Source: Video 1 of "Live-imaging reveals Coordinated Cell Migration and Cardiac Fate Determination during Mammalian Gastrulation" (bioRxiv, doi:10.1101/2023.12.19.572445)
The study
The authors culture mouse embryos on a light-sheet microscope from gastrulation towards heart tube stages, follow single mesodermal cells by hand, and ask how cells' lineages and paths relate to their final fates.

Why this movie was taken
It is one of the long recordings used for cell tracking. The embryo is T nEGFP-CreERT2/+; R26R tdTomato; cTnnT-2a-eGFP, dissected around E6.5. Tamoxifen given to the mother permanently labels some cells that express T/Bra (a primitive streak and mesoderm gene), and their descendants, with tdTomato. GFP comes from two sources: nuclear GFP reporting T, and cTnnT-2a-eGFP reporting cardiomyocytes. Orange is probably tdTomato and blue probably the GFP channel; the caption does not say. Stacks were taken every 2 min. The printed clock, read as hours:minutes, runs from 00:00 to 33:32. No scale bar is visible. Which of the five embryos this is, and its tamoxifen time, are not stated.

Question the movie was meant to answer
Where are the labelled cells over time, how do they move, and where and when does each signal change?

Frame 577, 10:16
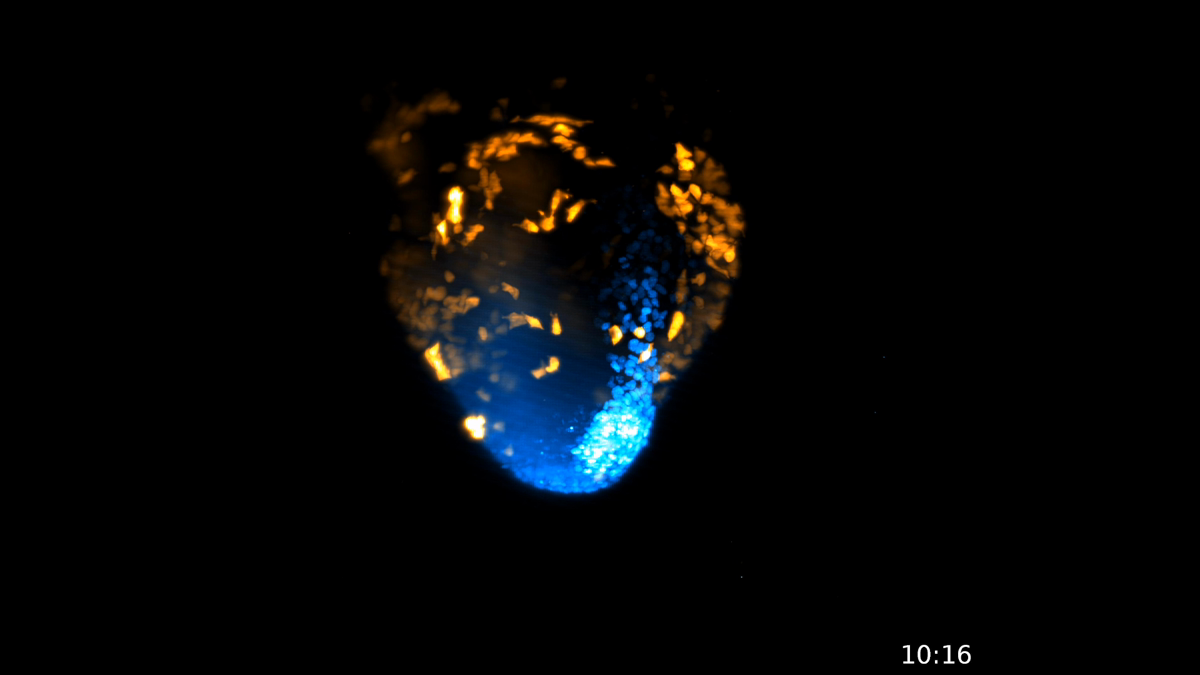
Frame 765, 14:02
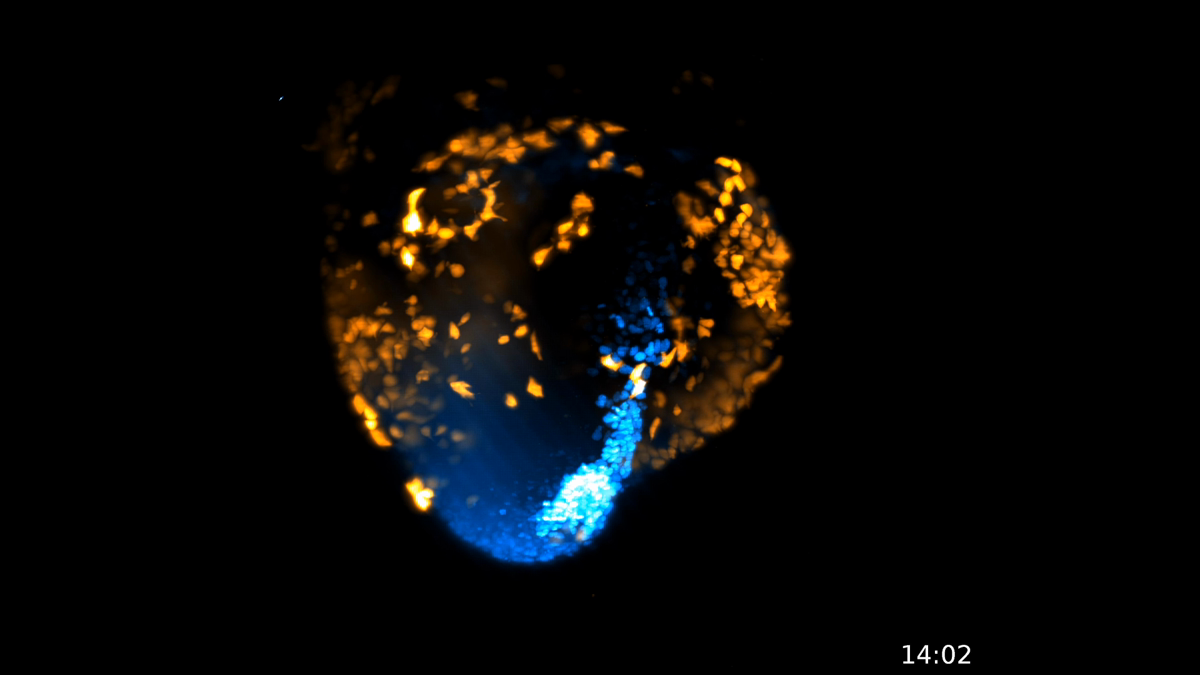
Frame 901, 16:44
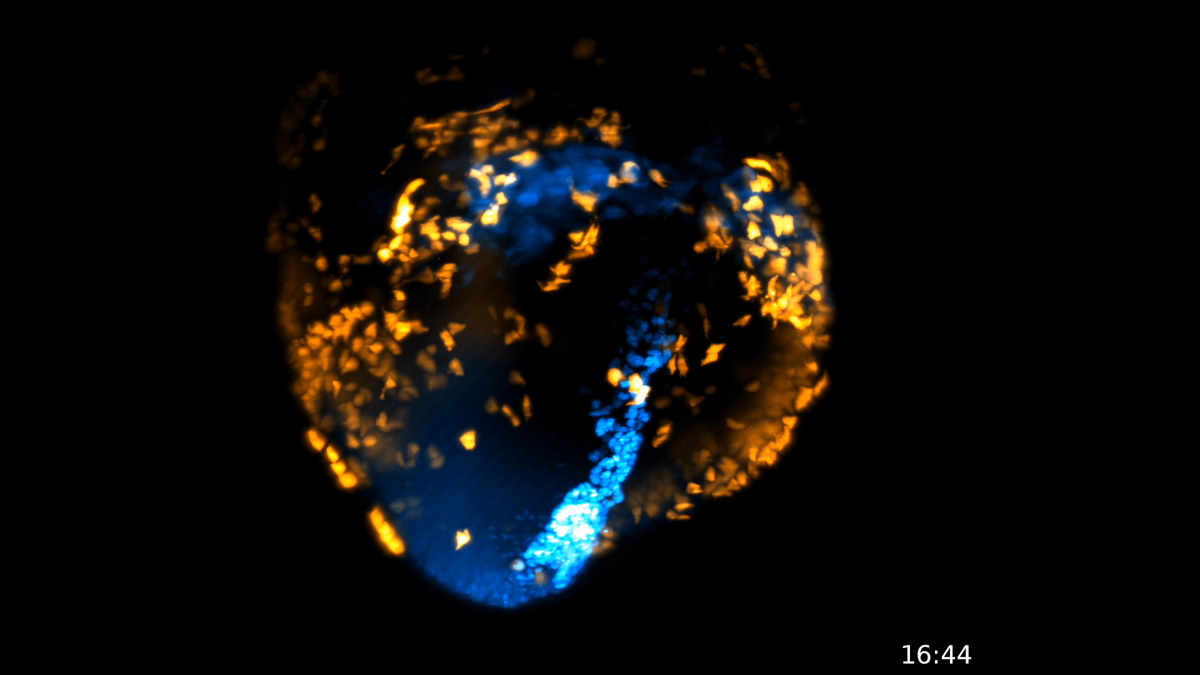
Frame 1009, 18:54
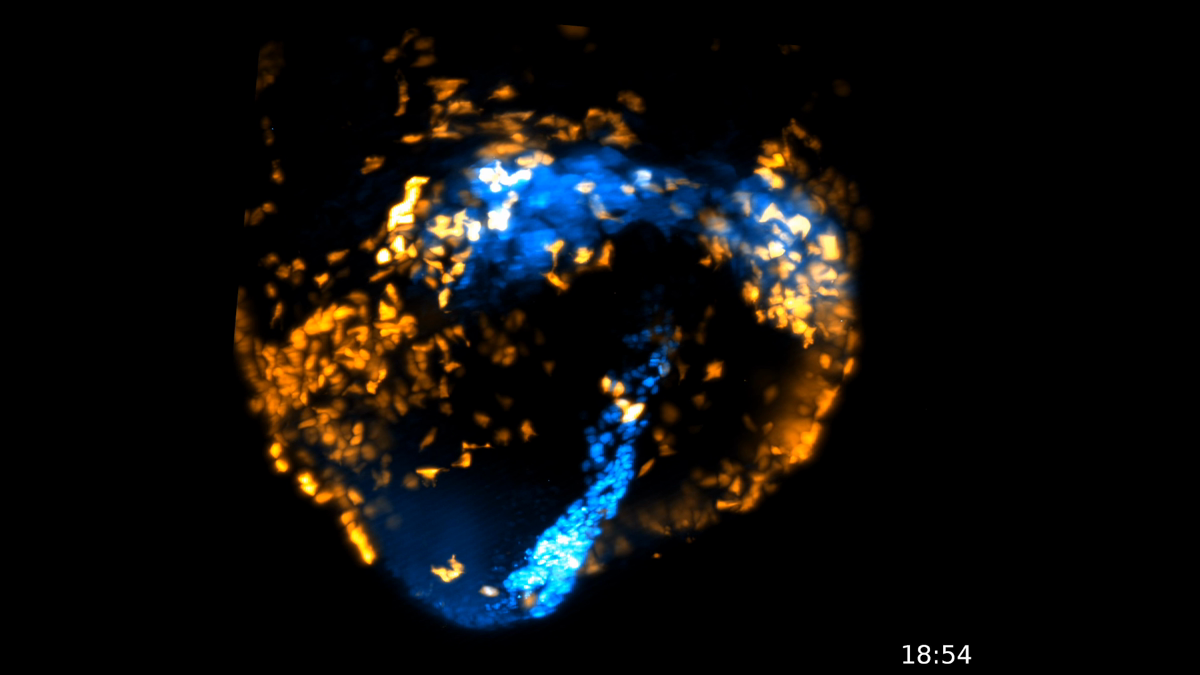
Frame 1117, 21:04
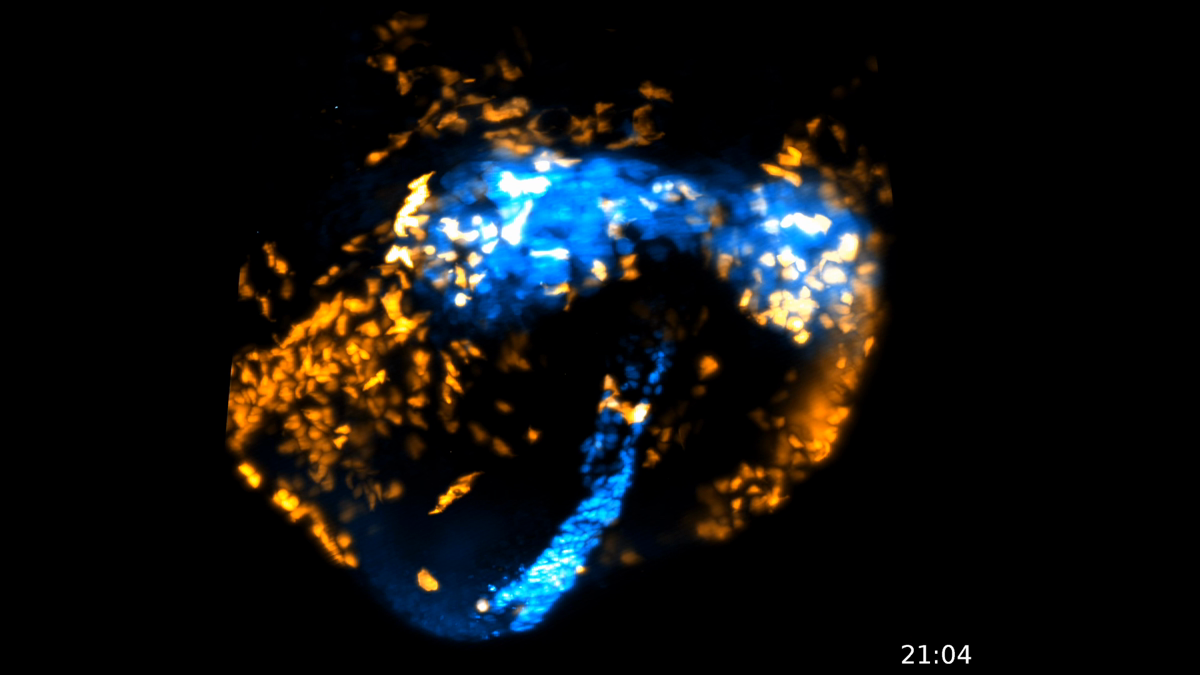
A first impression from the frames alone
The first probable cTnnT-GFP arises in a region with few tdTomato cells, while the densely labelled lobe brightens later. Seen: the first hazy GFP, from about 13:30 to 15:22, lies in an area with few labelled cells. The other half has a dense labelled group and reaches a similar level about 1.5 h later. Known: the tamoxifen label captures cells expressing T during a limited window. Inference: the first differentiating cells may have left the streak outside that window, linking streak exit time to differentiation time. Patchy recombination and unequal depth are strong alternatives.

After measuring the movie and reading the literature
No sign that marking predicts heart-muscle onset
In one mouse embryo the heart-muscle signal does begin about an hour earlier in a patch with fewer lineage-marked cells, but the one marked cell object followed through onset lit up with its surroundings and mark density did not track onset around the crescent, so a link between the two is unsupported though not excluded.

First, what could not be tested: whether marked and unmarked heart cells switch on at different times needs 3D per-cell measurement, and this movie is a projection. The nearest substitute succeeded for 1 of 16 marked objects.

The movie shows an embryo in which descendants of cells that expressed the streak gene T around a tamoxifen dose glow orange, and differentiating heart muscle glows blue. The first reader saw blue start where orange cells are sparse and proposed that the first heart-muscle cells left the streak outside the labelling window.

The observation holds in this embryo. Blue rises in the paramedian part of the image-left half from about 13 h; the densely marked right lobe reaches the same levels 1.1-1.2 h later. A brightness step at frame 733 does not create it, and the paper's own 20 h panel shows the same layout.

The explanation is not supported. The one object followed through onset brightened with the tissue around it, 13.81 against 13.99 h at one level and 14.23 against 14.77 h at another. Pooled marked and unmarked pixels in the early region cross the same levels within about 0.3 h. Over ten sectors mark density does not track onset; the 1%-marked sector is late and the earliest is 35% marked. In Video 2, another embryo given a later dose, blue appears in a densely marked cluster.

Other measurements lean the other way. In 3 of 3 early sectors marked pixels are later than unmarked ones, and in 9 of 10 frame-and-region comparisons marked cells are dimmer than their rings. Both compare a higher percentile of unmarked pixels and include marked cells that never become muscle, so I discount them, but they keep the reader's idea at about 15%.

The paper maps marked cells only: at 20 h positives lie in the upper parts of both halves, with many negatives lower down. Earlier work with this driver attributes missed ventricular progenitors to low Cre at mid-late streak stages, so absence of orange is a poor clock for streak exit. That early LV/AVC progenitors differentiate before late atrial ones is already the paper's result.

What remains is a lag between two regions of one embryo, cause untested. Depth or tilt could produce it, and an earlier study detected no left-right difference in cTnnT or Nkx2.5-GFP.

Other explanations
1. Reader's idea, that unlabelled cells left the streak outside the label window and differentiate first. For: regional coincidence; 3 of 3 early sectors show labelled pixels later. Against: the tracked object (n=1), no density-onset correlation, late 1%-label sector, Video 2. Not excluded; about 15%. 2. Depth, tilt or light-sheet attenuation causes the regional lag. For: hazy signal, one projection, the authors say deep cells may miss threshold. Against: right-lobe tdTomato is sharp. Untested; about 35% as a contributor, overlapping with the best explanation. 3. True left-right staggering, one embryo; about 15%, overlapping. 4. tdTomato masking or bleed-through. Small: pre-onset cells carry B about 3, orange-only median 0-2. The earlier right-lobe crossing by labelled pixels does not refute masking, since the unlabelled pixels there include dark background. About 5%. 5. Step at frame 733: the rise starts before it; under 3%.

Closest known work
Nearest: PMC12170898 (opened by keyword), the published version of this study: LV/AVC progenitors are born first and differentiate first (first 16 h, last 31 h), atrial later. Same embryos; links exit time and differentiation by lineage, not labelled vs unlabelled cells within the early crescent. PMC8158918 (opened by keyword): same driver; low T and Cre at mid-late streak stages is offered for why not all ventricular progenitors are labelled, so missing label need not mean another exit time. PMC5731822 (opened by keyword): cTnnT first in subsets of cells, crescent differentiates over 5-6 h, no left-right difference in cTnnT or Nkx2.5-GFP detected, unlike the lag here. PMC11357989 and PMC5059139 not opened. Left as new: only a 1.1-1.2 h lag between two regions of one embryo, uncorrected for depth.

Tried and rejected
Backward tracking of 16 labelled objects from frame 928: 1 of 16 informative; the rest were lost after onset or too early, or never switched on. First track of the same kind of midline object was lost at frame 934 and jumps size at 652. Pixel sectors and cell-ring pairs mix fates and use unequal percentiles, and point partly against my reading; the frame 736 pairs (0 of 2 at half ring) and frame 976 right-lobe pairs (2 of 5; 28 vs 74.5) are the clearest contrary ones. Image-lateral box dropped because saturated orange turns white. Seam rejected as cause.

